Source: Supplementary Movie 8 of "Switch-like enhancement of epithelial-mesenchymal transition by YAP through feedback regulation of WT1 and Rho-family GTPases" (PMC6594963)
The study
The authors grow sheets of MDCK cells (dog kidney epithelium) inside a stencil on collagen-coated arrays of parallel nanoscale ridges (NRA; 800 nm wide, spaced and high) that mimic aligned matrix fibres. They lift the stencil, film the sheet as it is free to expand, and test the role of the transcription regulator YAP.

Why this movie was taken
It combines YAP knockdown with drugs against the small GTPase Rac1 and its activator TRIO. Phase contrast, no fluorescent marker. Six panels, all on NRA: top row control cells, bottom row YAP-knockdown (YAP KD, shRNA) cells; columns are no drug (Control), NSC23766 (Rac1 inhibitor) and ITX3 (TRIO inhibitor). In each panel the sheet is below and cell-free surface above; the dashed line probably marks the starting edge (not stated). Printed clock 20 to 360 min, 18 frames, so about 20 min apart. Scale bar 100 µm. Ridge direction is not marked.

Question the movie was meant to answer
How do Rac1 or TRIO inhibition affect cell migration and the sheet edge, in control and in YAP-knockdown sheets?

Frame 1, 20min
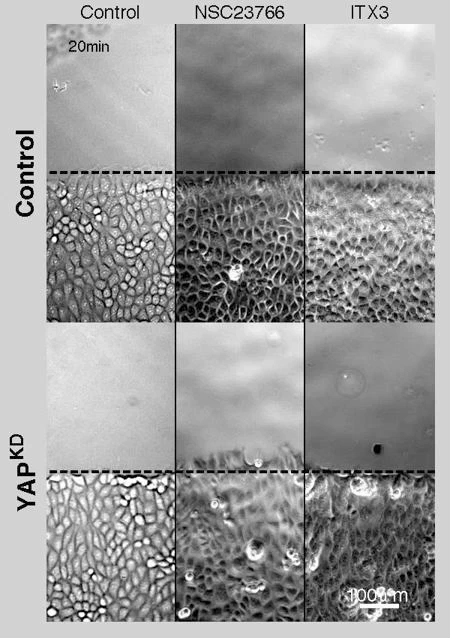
MDCK cells form a cohesive epithelial sheet: cadherin junctions bind neighbours together, and integrins grip the collagen-coated ridges. Lifting the stencil gives the front row a free side. In MDCK sheets generally, Rac1 then drives branched actin assembly into lamellipodia at that side, front cells pull on the cells behind through their junctions, and some become leaders of finger-like protrusions. TRIO is an exchange factor that loads Rac1 with GTP; NSC23766 blocks Rac1 activation by TRIO and Tiam1, while ITX3 targets TRIO's Rac-activating domain. YAP responds to spreading and tension and regulates genes for adhesion and the cytoskeleton. The experiment asks whether the advance of the sheet, and the shape of its edge, depend on TRIO–Rac1 differently when YAP is depleted.

At 20 min all six sheets are still confluent, packed as a cobblestone of small polygonal cells, and five have fronts close to the dashed line with no fingers. The YAP KD sheet in NSC23766 already lies roughly 50 µm beyond it, probably too far for 20 min of crawling, so its starting edge may have been uneven or placed differently. Bright, rounded cells sit in or on several sheets, probably dividing, loosely attached or dying; phase contrast cannot separate these.

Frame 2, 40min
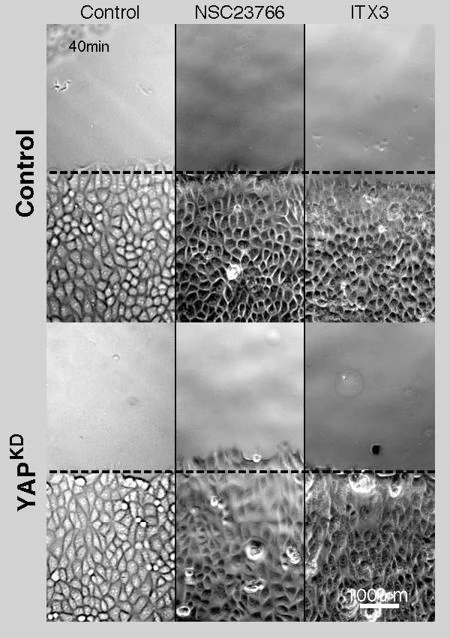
The control sheets are starting to move into the free space. In the undrugged one, front cells now push thin, uneven protrusions up to about 25 µm past the line. The NSC23766-treated one does the same, sending at least two small groups of protrusions roughly 25–30 µm beyond it. Blocking Rac1 activation therefore has not stopped the first protrusions, perhaps because some Rac1 stays active, other activators supply it, or Cdc42- and formin-driven actin takes over. The ITX3-treated control front sits roughly 20–40 µm behind the line, but 20 min is too short to call that a block.

Most bright, rounded cells in both undrugged sheets are still bright. A few in the row along the YAP KD edge have flattened, probably spreading as they gain free space.

The undrugged and ITX3-treated YAP KD fronts do not clearly advance. The NSC23766-treated one does creep forward, by about 10 µm in its lowest stretch, carrying a rounded cell with it. That is much less than the distance it already lay past the line, so an offset starting edge remains the likelier reason for its lead, although these cells can evidently still crawl.

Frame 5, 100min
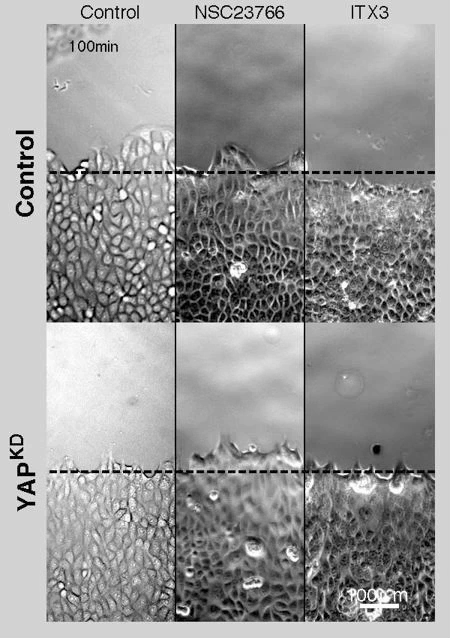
The undrugged control front has become a collective, uneven advance. Its fastest group forms a broad, rounded finger that reaches about 115 µm past the line, while a neighbouring notch lags near it. The rows just behind have moved about 25 µm toward the gap in this hour, whereas rows more than about 130 µm back have hardly moved, so recruitment is still confined to the front of the sheet. Front cells are probably pulling followers through cadherin junctions.

With NSC23766, the two early protrusion groups grow into wedges reaching roughly 60–70 µm, and the rows behind follow as far as in the undrugged sheet, but the edge between the wedges stays at the line. Its smooth, concave outline may be under actomyosin tension, though no marker shows it. The ITX3-treated control remains behind the line with one small point; its followers barely move and part of its edge slips back about 10 µm. Impaired advance is now more convincing and suggests a need for TRIO.

YAP KD fronts now extend slender points, up to about 55 µm undrugged and 30 µm in ITX3. The NSC23766-treated front advances as well: its tallest point gains about 35 µm, to roughly 95 µm, and the edge between points rises about 20 µm. YAP depletion slows the undrugged advance but does not abolish protrusion.

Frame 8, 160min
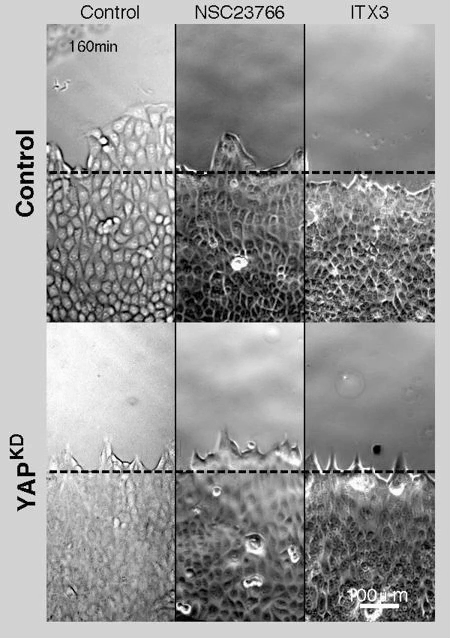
The undrugged control sheet keeps moving as a broad collective. Its leading finger reaches about 175 µm past the line, roughly 1 µm/min over this hour, and spreads sideways, while the notch beside it still sits at the line. Rows 130–250 µm back have now begun to move, by about 15–20 µm, so recruitment is travelling backward through the sheet. A cell in the finger's shoulder rounds up and becomes two between 140 and 160 min, so cells divide while they advance.

With NSC23766, control cells lengthen one wedge to about 100 µm, its growth slowing in the last 20 min, and the neighbouring wedge barely moves. Followers there still shift about 20 µm, so reduced Rac1 activity seems to limit the recruitment of edge cells more than movement behind the edge. The ITX3-treated control is essentially stalled: one point reaches the line, part of the edge slips back another 10 µm and followers stay put.

Undrugged YAP KD cells extend points to about 85 µm, with concave edges between them that suggest tension. ITX3-treated YAP KD points reach about 50 µm while one valley between them withdraws to about 25 µm behind the line. The NSC23766-treated YAP KD front adds about 20 µm to its tallest point, now near 115 µm, and then slows; the rest hardly changes. ITX3 thus permits more points in YAP KD than in control, perhaps because YAP depletion lessens dependence on TRIO, though one field each cannot establish this.

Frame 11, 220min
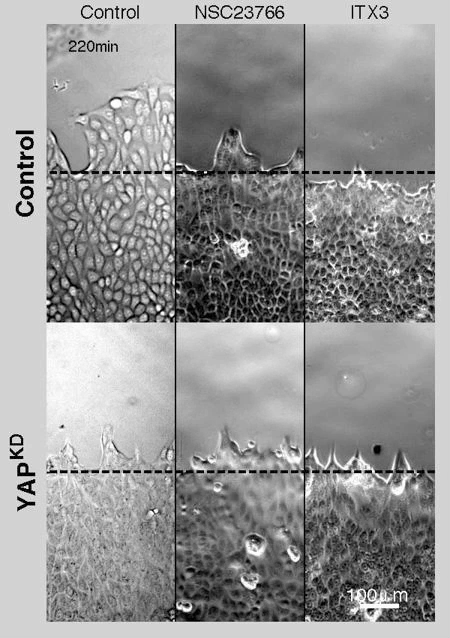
The undrugged control sheet keeps advancing as a broad collective: its leading finger gains about 50 µm, reaching roughly 225 µm, with no clear slowing. Rows 250–370 µm back, still until about 160 min, now move about 20 µm, so the deep sheet has been recruited. A cell at the finger's shoulder reaches sideways over the notch, whose floor stays at the line and has smoothed into a U. In other MDCK sheets, actomyosin cables line such flanks and suppress new leaders; one probably acts here. Single bright rounded cells appear in the finger, possibly entering division.

NSC23766-treated control cells add only about 10 µm to their main wedge, which becomes steeper and narrower near its tip. Beside it only a low shoulder forms, about 45 µm high, so few neighbours are recruited. The ITX3-treated control stays behind the line except for one point, now about 20 µm past it.

Undrugged YAP KD cells extend their longest point to about 120 µm, somewhat over half the control's rate. ITX3-treated YAP KD points reach about 65 µm, with clear arches between them, strengthening the contrast with control. In NSC23766 the tallest YAP KD point stops near 118 µm, a smaller one beside it blunts, and rounded, bead-like cells appear along the edge from about 180 min, perhaps losing adhesion.

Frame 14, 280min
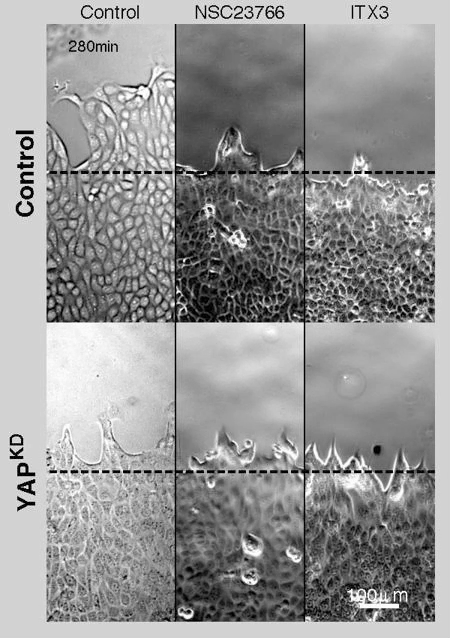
The undrugged control sheet keeps advancing at a slightly lower rate: its finger gains about 40–45 µm, reaching roughly 270 µm. A rounded cell inside it becomes two between 240 and 260 min, so division continues during migration. Its shoulder cell moves about 50 µm forward and stretches about as far sideways, arching over the notch while the floor rises only about 10 µm. The cell probably grips ahead and to the side, so the finger may eventually bridge the gap instead of pulling its floor forward.

Undrugged YAP KD cells extend their main point by about 50 µm, to roughly 170–175 µm, a faster pace than in the last hour and now similar to the control's. A second group at the edge of the field rises from about 75 to 185 µm, part of it probably entering from outside the field. A small intermediate point disappears as the edge between them smooths into a wide arch, probably under tension.

ITX3-treated control cells push their single group to about 50 µm, but the rest stays behind the line, suggesting that few edge cells can bypass TRIO inhibition. ITX3-treated YAP KD cells lengthen their tallest point to about 95 µm, while one valley withdraws to about 50 µm behind the line, perhaps through contraction. The NSC23766-treated control front is nearly stationary. In YAP KD, the edge between its two main points slips back about 15 µm although the points stay long, so the sheet is losing ground there.

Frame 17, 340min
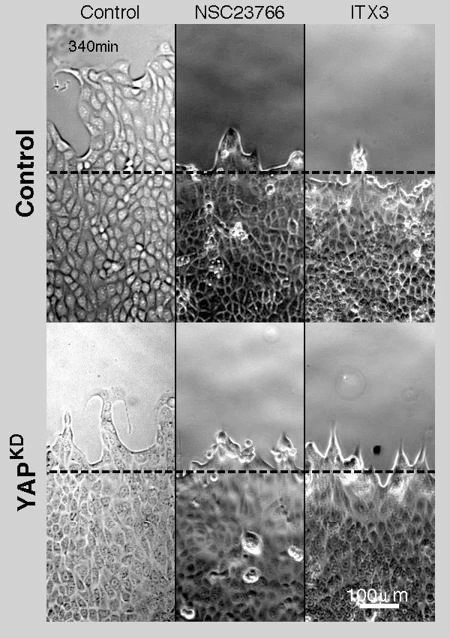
The undrugged control sheet is now closing in on its laggard region as well as advancing. The finger gains about 60 µm, reaching roughly 330 µm, and after 300 min the notch floor itself climbs about 30 µm. The shoulder cell moves forward with the front rather than across the gap, so my bridging guess is weakened; junctional pulling or a contracting edge cable could lift the floor.

Undrugged YAP KD cells extend their main point to about 210 µm. Its tip spreads sideways into two hooked arms, one trailing a thin process, while the arch floors hardly move. The group at the field's edge reaches about as far and widens into a column several cells across, so not every YAP KD advance is a thin point.

ITX3-treated controls lengthen their single group about 25 µm. ITX3-treated YAP KD cells lengthen their tallest point to about 130 µm and raise a new one to about 65 µm; two shallow valleys climb 10–20 µm and the deep one partly recovers, so edge cells between points are beginning to follow.

NSC23766 holds the main control wedge stationary, the second wedge's tip rounds up at 340 min, and rounded, granular cells accumulate inside that sheet, possibly dying. In YAP KD, the peaks blunt, tip cells look rounder and the edge between peaks slips back a further 20 µm, probably from retraction or weakened adhesion.

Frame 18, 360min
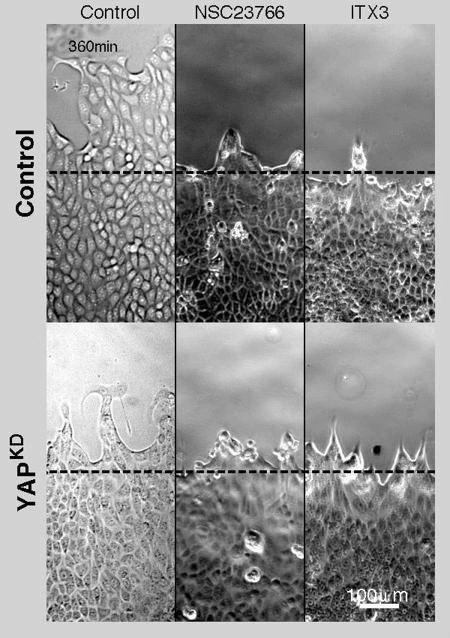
The undrugged control sheet is still moving as a connected front. Its leading finger gains about 20 µm, to roughly 350 µm, and the notch floor rises nearly as much. The laggard cells are therefore catching up, probably drawn forward through junctions, an edge cable or their own crawling.

Undrugged YAP KD cells hardly lengthen their main point, while its tip keeps spreading sideways. A second point swells into a knob at its tip and gains about 20 µm, and the broad group at the field's edge hooks sideways. Tip cells can still spread, but the arch floors between them barely move.

NSC23766 keeps the control wedge stalled. In YAP KD, the peaks become more lobed as their cells round further, strengthening the case for failing adhesion, though toxicity is possible. ITX3-treated sheets each extend their longest point by about 10 µm, and in YAP KD the shallow valleys between points keep rising.

Over six hours, both drugs restrict collective advance, but differently. In control sheets the rows behind the front moved about 175 µm undrugged, 70 µm in NSC23766 and under 20 µm in ITX3; in YAP KD they moved about 50 µm undrugged, 45 µm in NSC23766 and under 10 µm in ITX3. ITX3 leaves more points in YAP KD than in control, but its followers barely move in either.

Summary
MDCK cells advance collectively by gripping the collagen-coated ridges, protruding at the free edge and staying joined to their neighbours. Rac1, activated partly through TRIO, is known to drive lamellipodia. At 20 min all six sheets were confluent, and the NSC23766-treated YAP KD front already lay about 20–75 µm past the line. By 100 min undrugged control cells had formed a broad finger (115 µm), which reached about 225 µm at 220 min and 350 µm at 360 min; followers were recruited progressively further back, the deepest rows after about 160 min, and the lagging notch began to follow after 300 min. NSC23766-treated controls started wedges by 40–100 min, then stalled near 110 µm after about 220 min. ITX3-treated controls stayed behind the line except for one late group (50 µm at 280 min, about 85 µm at the end), and their followers barely moved. Undrugged YAP KD cells sent out points, the longest reaching about 215 µm, with arches between them, plus a broader group at the field's edge that reached about 210 µm. ITX3-treated YAP KD points grew throughout, the tallest to about 140 µm, while one valley withdrew behind the line. NSC23766-treated YAP KD cells lengthened their main point to about 118 µm by 160 min, then stalled, rounded up and lost ground between the points.

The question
The movie answers this partly. In control sheets, both drugs strongly reduce advance and turn a broad front into isolated points: a few wedges with NSC23766 and one group with ITX3 (220–360 min). Rows behind the front moved about 175 µm undrugged, 70 µm in NSC23766 and under 20 µm in ITX3. In YAP KD sheets, already slower and more pointed without drug (followers about 50 µm), ITX3 shortens the longest point but leaves several points, with followers nearly still; NSC23766 allows an early advance, then a stall and partial retreat. Neither drug restores broad advance. The results fit TRIO–Rac1 supporting recruitment along and behind the edge, with some contribution remaining after YAP depletion; in other MDCK sheets, blocking Arp2/3-driven lamellipodia also slows the whole monolayer (PMC5990758). In two other movies of this study NSC23766-treated control sheets also send out one narrow column, but an ITX3-treated control field forms several points, so their number varies. With one field each here, unequal starting edges, possible toxicity and no Rac1 or tension readout, the movie cannot establish that YAP acts through TRIO–Rac1.

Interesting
1. NSC23766-treated control cells start wedges but do not sustain them (100 versus 220–360 min), although followers keep pace with the undrugged sheet until about 160 min. Initiation may need less Rac1 activity than sustained recruitment, or inhibition may build slowly. The stall is clear, the cause uncertain. Test with a Rac1 FRET sensor, drug pretreatment and washout.

2. Undrugged YAP KD tips spread sideways and hook while the arch floors barely move (280–360 min). Tip cells may retain protrusive ability but be held by a contractile edge or fail to transmit pull. The shape is clear; tension is a guess. Test with myosin and cadherin imaging, laser cuts of the arches and traction maps.

3. NSC23766-treated YAP KD cells form beads along the edge from about 180 min, and later the peaks blunt and the edge between them slips back about 40 µm (220–360 min), unlike the growing sharp points in ITX3. Combined YAP and Rac1 loss may weaken adhesion, or the drug may be toxic: rounded, granular cells also accumulate in the NSC23766-treated control sheet. The rounding and retreat are clear, the cause is not. Test with paxillin and viability markers, dose series and Rac1 knockdown.

